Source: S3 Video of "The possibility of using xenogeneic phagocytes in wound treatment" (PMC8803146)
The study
The authors collect hemocytes (blood cells) from the blue blowfly Calliphora vicina around metamorphosis, characterise them by staining, electron microscopy and cytometry, and test in vitro how they behave with vertebrate tissue, to assess them as candidate phagocytes for wounds.

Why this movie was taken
It belongs to the in vitro wound model. According to the methods, large pieces of pig meat (up to 3 cm) immersed in culture medium were covered with a suspension of prepupal hemocytes; the caption says only "substrate simulating the wound surface". The medium was phosphate-buffered saline with heat-inactivated plasma of diapausing larvae and antibiotics. Single view through a stereomicroscope; no fluorescent marker or stain is mentioned, and the strain is a laboratory wild-derived one. Time-lapse, played at 90x real speed; the caption places it 3 hours after the cells were added. Frame interval and total real duration are not stated, and no clock is visible in the supplied frames. Scale bar (visible in the first frame) 100 µm.

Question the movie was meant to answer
How do the hemocytes behave, individually and relative to one another, on a wound-like surface over time?

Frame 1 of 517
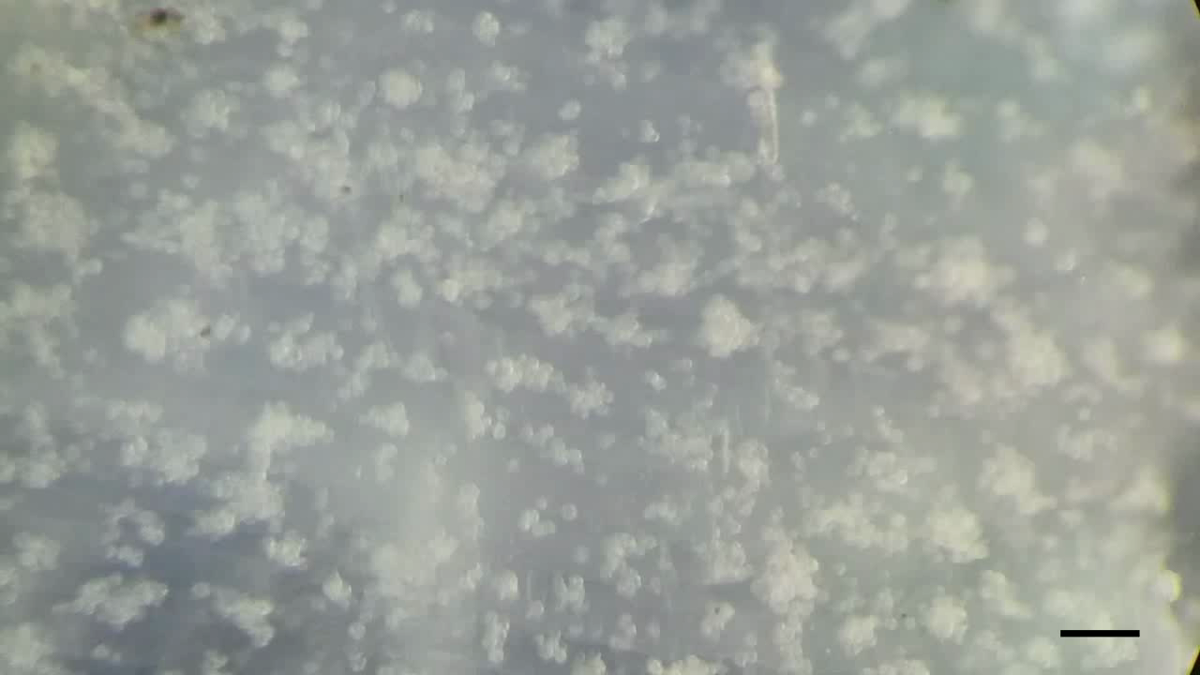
The system is a population of blowfly immune cells placed on pig meat that stands in for a wound bed. In prepupae of flies, circulating hemocytes include macrophage-like plasmatocytes, which adhere, crawl and engulf debris, and help clear larval tissues dismantled at metamorphosis. Calliphora blood also contains thrombocytoids, large cells known to shed cytoplasmic fragments that glue hemocytes together in clotting and encapsulation. The experiment asks whether these cells keep such behaviour on vertebrate tissue: whether they crawl, recruit one another or disperse, and whether they attack the substrate.

About three hours after seeding, the hemocytes are already largely aggregated. Few lie alone as rounded bodies, roughly 15–25 µm across; most sit in knobbly clusters, in which single cells still bulge at the edges. Compact larger clusters are around 60–100 µm wide, and elongated or touching groups reach 150 µm or more. The cells cover only about a third of the tissue, so they form neither a continuous sheet nor one clot. Many cells look round rather than flattened, but unstained cells seen only by scattered light could hide thin lamellae, and cell types cannot be told apart. One frame also cannot show whether the clusters grew by migration and adhesion or settled as clumps; movement in later frames should help decide.

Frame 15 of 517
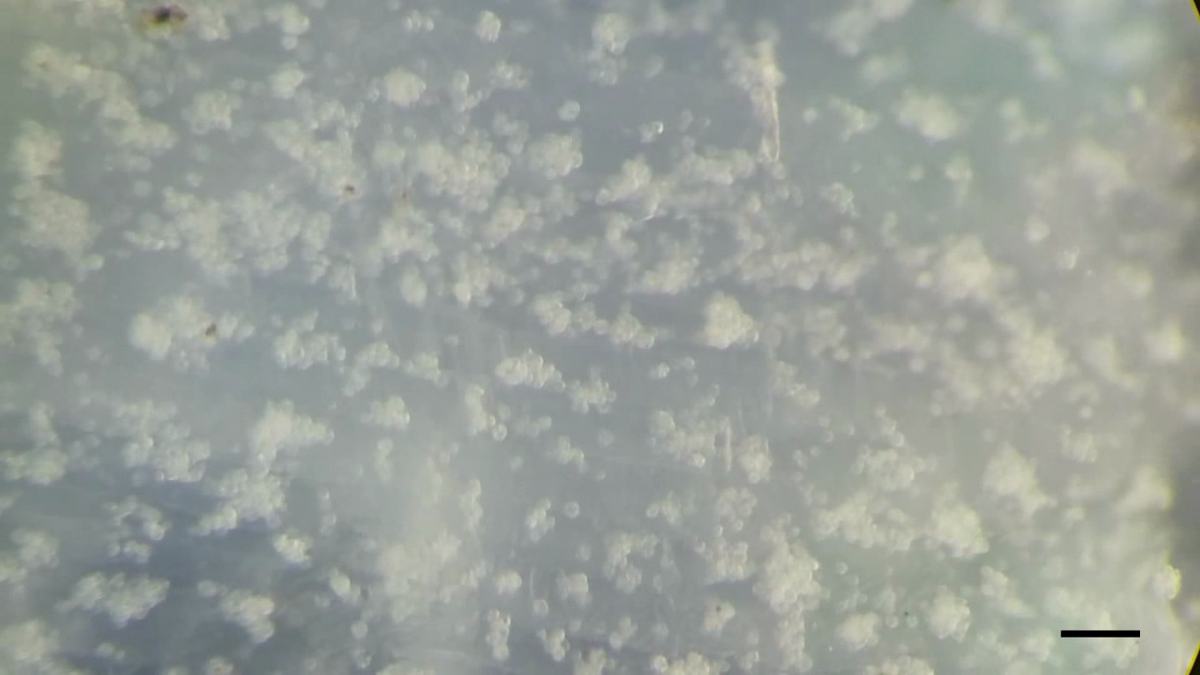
The hemocytes already appear to rework their contacts, over what is probably under a minute of real time if playback is at a usual video rate. Most of the visible displacement is shared: clusters, debris and fibres on the meat shift together, by about 1 µm on one side and roughly 4–6 µm on the other. That part is passive, with meat or medium carrying the cells, and should not be read as migration.

Beyond this shared shift, small groups change shape while debris on the meat keeps its form. In the sharply focused middle region a lone cell and the small clump beside it close the few micrometres between them, and a slanting chain starts to separate into a row and a clump. This probably reflects cells crawling or pulling on neighbours, although settling of the still-shifting tissue could contribute. No large cluster clearly fuses or breaks up, and the tissue between them stays exposed. The movements do not show whether plasmatocyte adhesion or thrombocytoid fragments hold the clusters together, and directed recruitment is not evident.

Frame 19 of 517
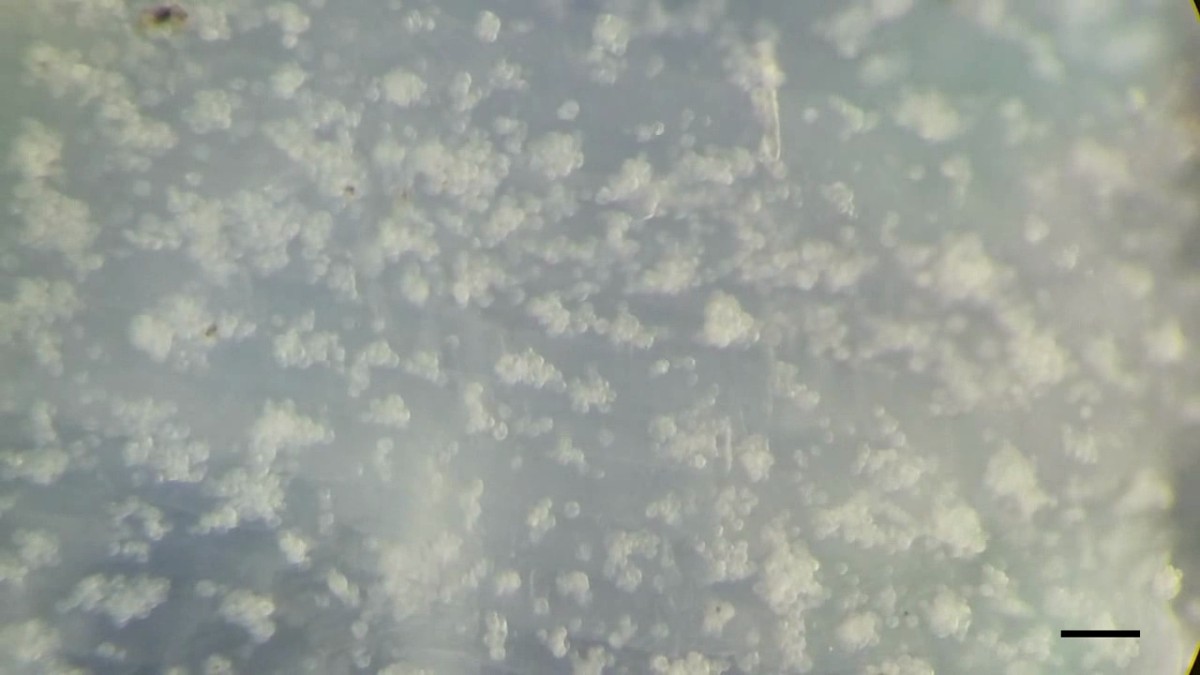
The hemocytes show almost no change by eye over these few frames, probably only 10–15 seconds of real time if playback is at a usual video rate. Clusters keep their outlines and neighbours, and no cell clearly joins or leaves a group. Within clusters, shapes still shift by about a micrometre or two, at much the same pace as before, so the slow rearrangement probably continues below what the eye can follow. The slight blurring and brightening of clusters toward the edge of the meat come and go with focus and light, so they do not show cells spreading or rounding up.

Fast crawling would have been visible. Drosophila prepupal hemocytes moving freely outside the body have been reported at about 0.4 µm per second (PMC3863427), which would carry a cell around 5 µm here. The blowfly cells in these crowded groups move less than that, which fits hemocytes held by the tissue and by one another rather than drifting or tumbling loose.

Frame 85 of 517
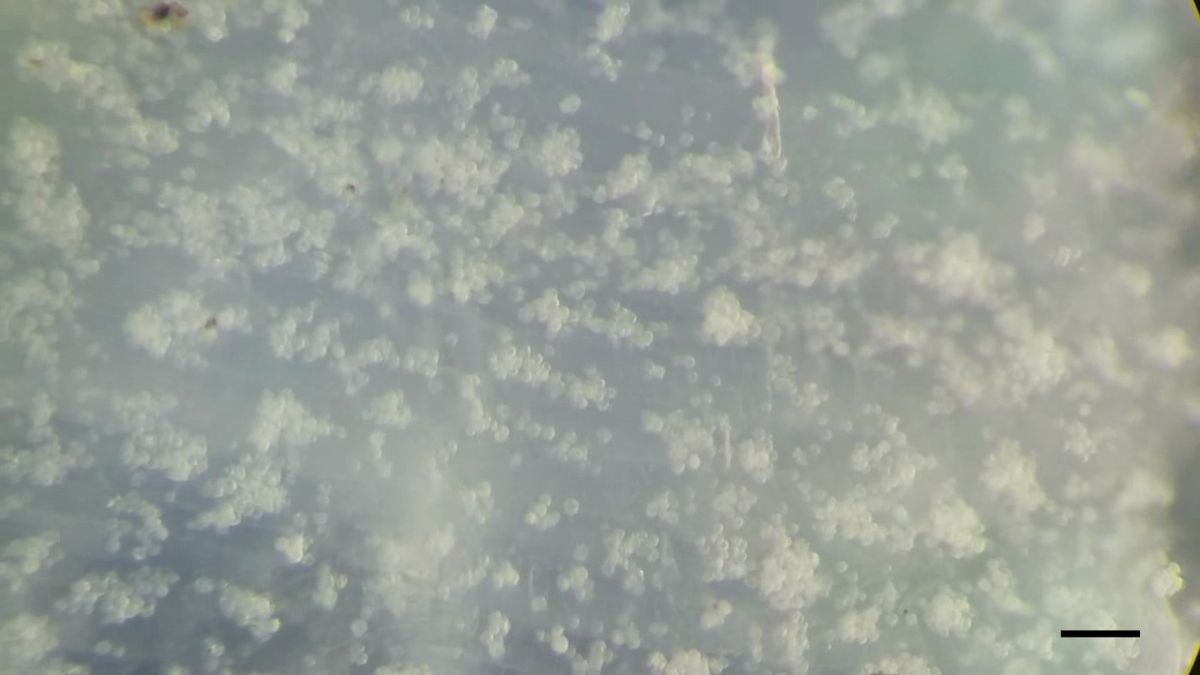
The hemocytes now visibly rearrange within and between their aggregates, which points to active movement by cells that stay adherent. The interval is probably three to four minutes of real time at a usual video rate. Dark specks on the meat barely move, yet an open ring of cells loosens into an arc, a compact clump near the upper edge separates into two smaller groups, and some mid-field neighbours become nearly continuous chains. Cells shift by about one diameter, gradually and in different directions, so passive drift of the tissue explains this poorly. Somewhat sharper focus may exaggerate how separate the cells look.

The pace is not even. Most of the change falls in the first minute and a half; contacts then change at only about a third of the earlier rate. The slowing comes as the tissue itself stops shifting, so part of the early activity may be cells readjusting after a disturbance. The implied speed, a few micrometres per minute, fits actin-driven crawling with adhesions made and released, though no lamellae are resolved. The largest clusters keep their place, and with loosening and linking both present, neither net aggregation nor dispersal is evident. The meat shows no visible erosion.

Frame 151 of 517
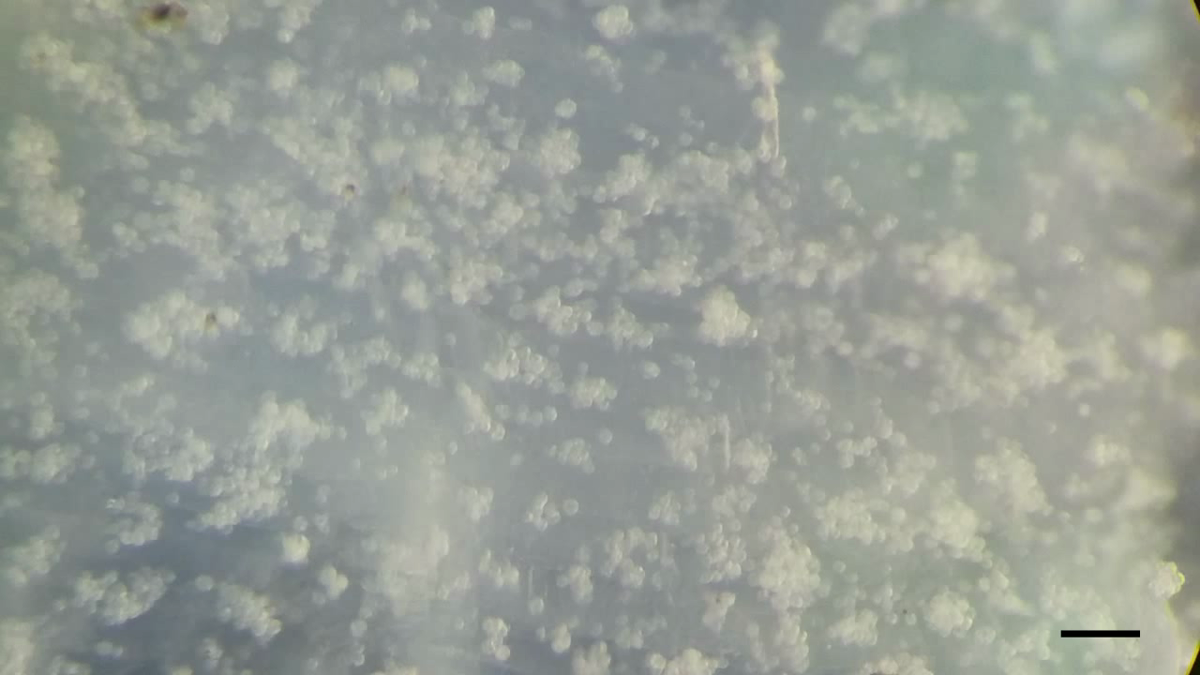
The hemocytes keep remodelling their contacts, and several loose groups now draw together into tighter clumps. The arc of cells noted earlier curls in progressively and becomes a compact clump, while a straggling group at the upper edge rounds up. Two large neighbouring clusters on the left become nearly continuous as cells fill the gap between them. Elsewhere links are lost: mid-field chains that had nearly joined draw apart into separate clumps. Specks on the meat stay almost in place, so shared drift explains little of this.

Compaction with breaking of bridges would fit cells crawling over and pulling on one another, with cell-cell adhesion locally winning over attachment to the meat; traction itself is not visible, and slight focus changes may exaggerate some gaps. The arc's closure shows that its earlier opening was not the start of dispersal. Exchange remains local, over a cell diameter or two in probably three to four minutes, with no common direction and no visible damage to the meat.

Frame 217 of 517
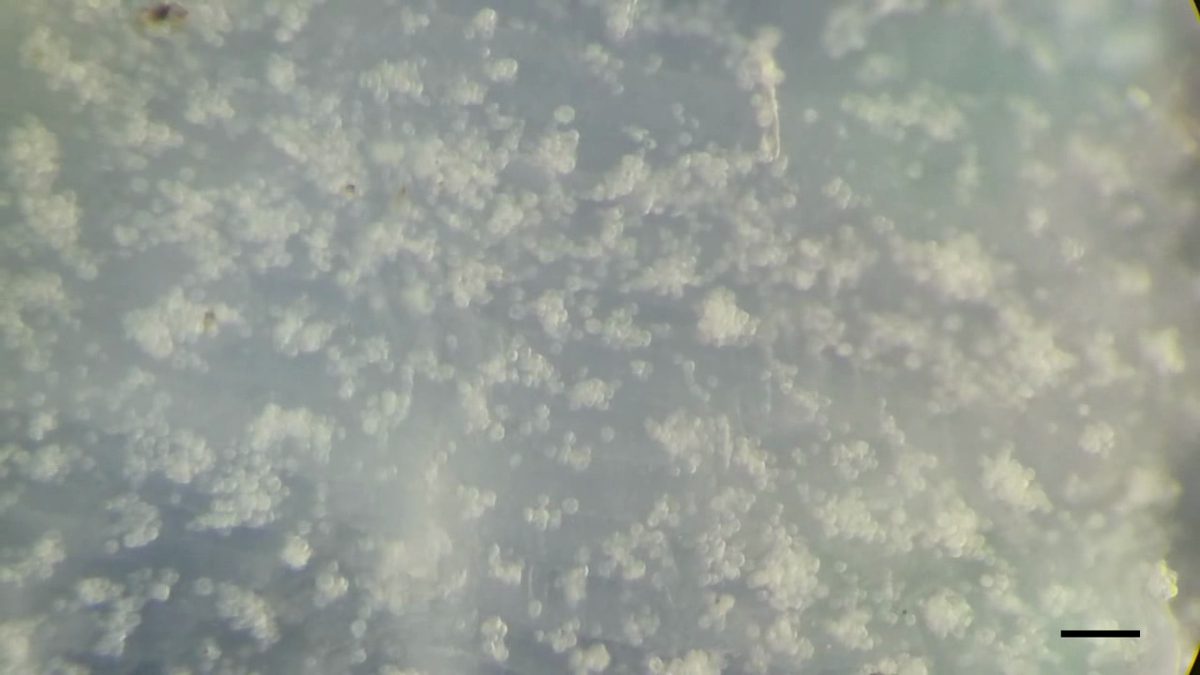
The hemocytes keep trading neighbours, and on the left loosening now outweighs merging. The two large clusters that had nearly joined pull apart: the bridging cells thin out and the upper cluster bends into an arch, opening a gap of about one to two cell diameters. Below them, an elongated clump gradually breaks into smaller groups. Specks on the meat hold their positions, so drift does not explain these separations, which are too gradual for a sudden detachment.

Elsewhere some cells tighten: a loose row in the lower right half gathers into a rounded clump, while the group that had rounded up at the upper edge stretches out again. The joining and compaction described earlier were therefore partly reversible. Reversible contacts fit crawling, plasmatocyte-like cells pulling on weak adhesions better than a set clot, although thrombocytoid fragments could still hold the compact cores, such as the unchanged mid-field cluster. Neither common recruitment nor damage to the meat is evident.

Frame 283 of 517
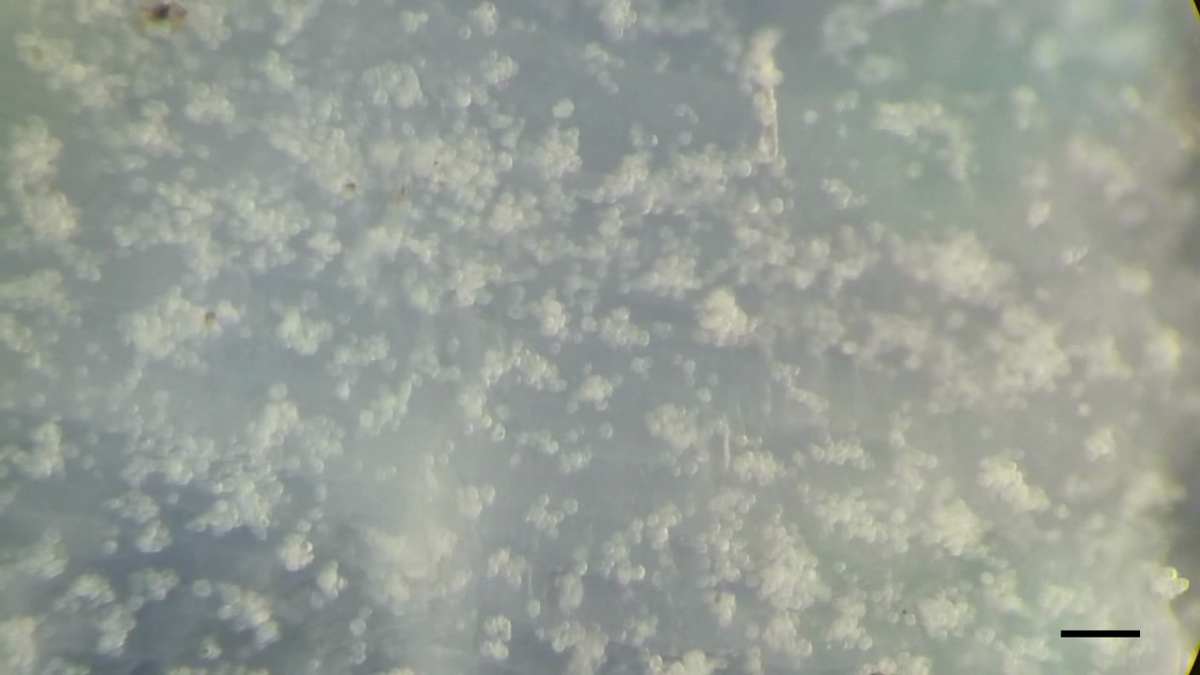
The hemocytes go on rebuilding their aggregates without settling into either a clot or a dispersed layer. On the left, the arched cluster reshapes stepwise: its crown pushes up into a narrow column, its right arm thins, and cells at its base again approach the cluster below, partly closing the earlier gap. Specks on the meat hold still, so these cells are moving relative to the tissue.

Elsewhere, a broad group right of centre divides into two compact clumps, exposing a thin fibre between them, while the rounded clump just beside it draws out into a row. Toward the upper right, separate cells and a straggling group join as a hooked chain.

Cells that change shape as a group while staying in contact are probably crawling over one another and exchanging weak adhesions. The mid-field cluster barely changes, so cohesion varies among aggregates, whether from cell type, fragments or packing. Exchange remains local, without common direction or visible damage to the meat.

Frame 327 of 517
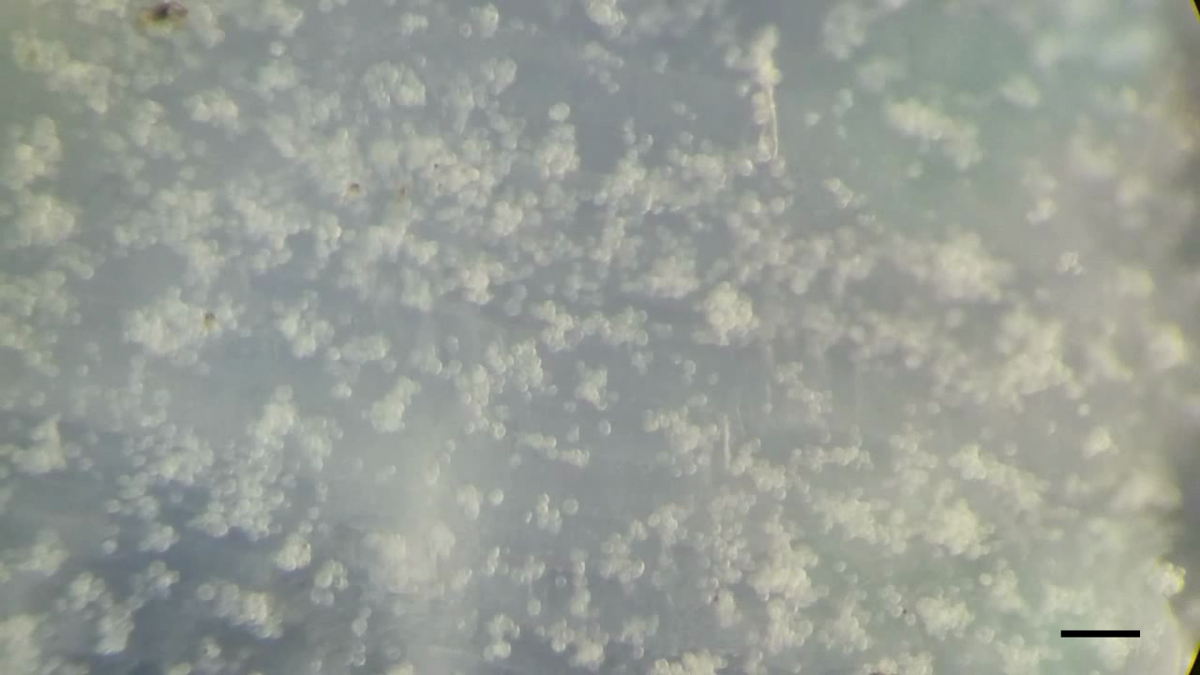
The hemocytes now exchange contacts faster, with compaction and loosening running side by side in neighbouring groups, over probably two to two and a half minutes. If the frame interval is constant, shapes change about half again as fast as in the interval just before and nearly three times as fast as in the quiet stretch around frame 85, while debris on the meat stays unchanged. Recovering adhesion or lamp warming could explain such a rise; nothing here tells which.

Toward the upper right, the hooked chain keeps its hanging arm at first, then draws it in and ends as a short, compact band. Left of centre, a straggling string gathers into a clump, and two separate mid-field clusters become nearly continuous. Meanwhile a tight clump at lower right first elongates and then loosens into a broader, irregular row, and another just right of centre opens into a chain beside the thin fibre. The fibre stays almost in place, so tissue drift does not account for these changes. Shortening of a chain whose cells stay together would fit crawling cells pulling on one another, although surface settling or slight tilting out of focus could contribute. The persistent mid-field cluster still holds. There is still no shared direction of movement, and no visible damage to the meat.

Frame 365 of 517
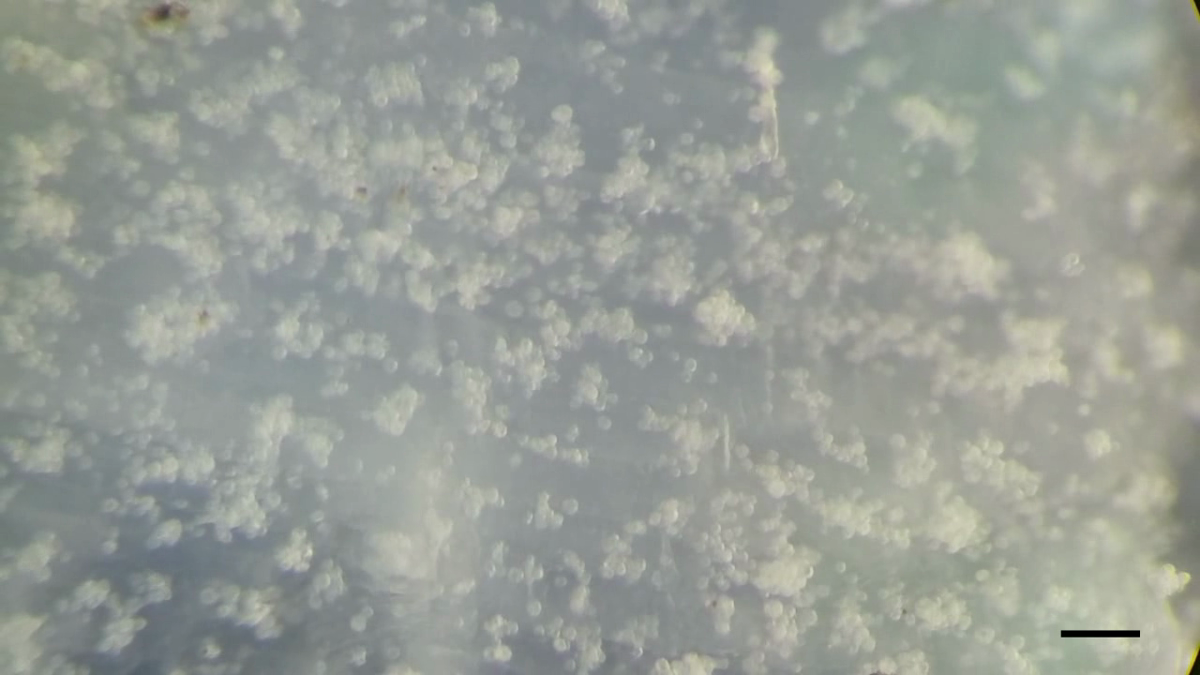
The hemocytes keep remodelling their contacts, and right of centre gathering now outweighs the loosening seen just before. Over probably about two minutes, the chain beside the thin fibre shortens stepwise into a knot of cells, while the row next to it bends into a short, sloping band. Farther right, a broad, loose group sorts into two clumps with a widening gap between them. The fibre stays put, so the cells themselves are moving. Pulling inward while releasing the cells between would produce compaction and separation together, as expected of crawling cells with exchangeable adhesions.

At lower left, a carpet of cells opens into clumps separated by bare tissue. Two dark specks lying among cells on the left creep a few micrometres in opposite directions, so neighbouring cells may be pushing or carrying them; engulfment is not shown, and such specks are imperfect fixed landmarks. The persistent mid-field cluster still holds. Clumping remains local, without common recruitment or visible damage to the meat.

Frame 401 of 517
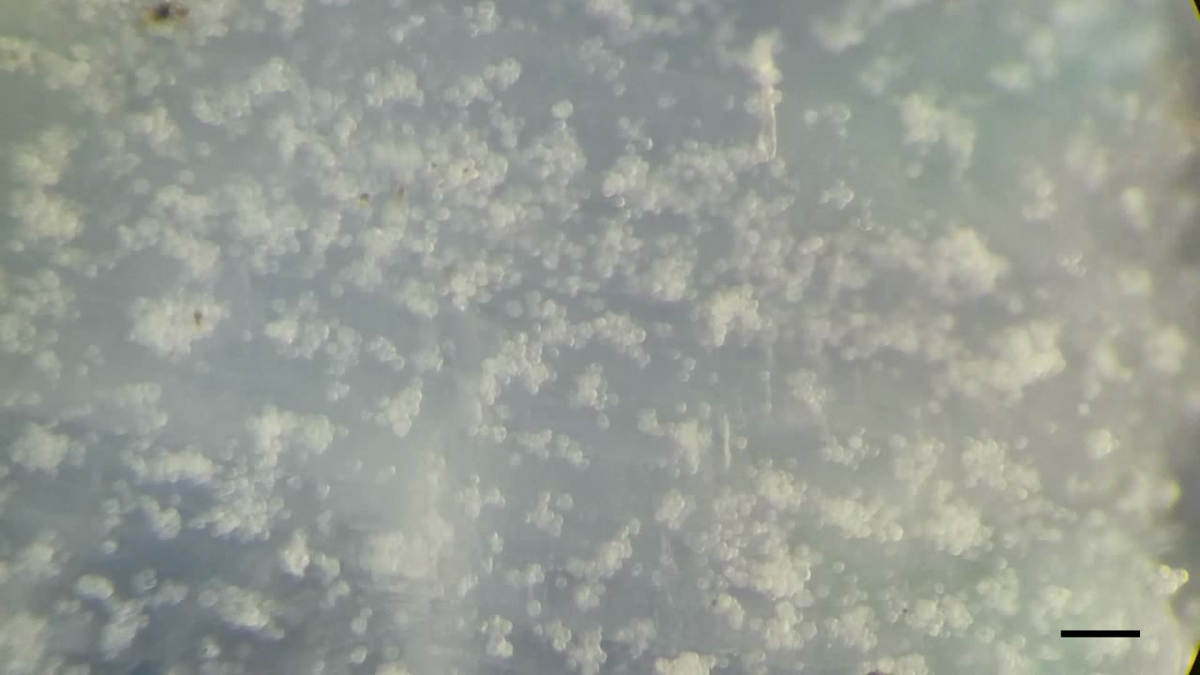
The hemocytes now loosen even the mid-field cluster that had stayed compact. A notch appears in its lower middle within the first half-minute or so, widens until the cells form an arch by about the middle of the interval, and the arch then persists while the nearby fibre stays in place. Its cohesion was therefore long-lived but not permanent, which weakens the suggestion that thrombocytoid fragments had fixed it as a clot core. Opening within about a minute is more simply explained by crawling cells exchanging adhesions, though tilting of a three-dimensional clump could contribute.

Other groups link up. Left of the opened cluster, two clumps join into a curved column, and below them a loop of cells and its neighbour become a sloping band. On the left, the top of an upright column joins the clump beside it as its connection to the cells below thins, so contacts are exchanged rather than simply gained. The speck-bearing cluster rounds up. Rearrangement remains local, without shared direction or visible damage to the meat.

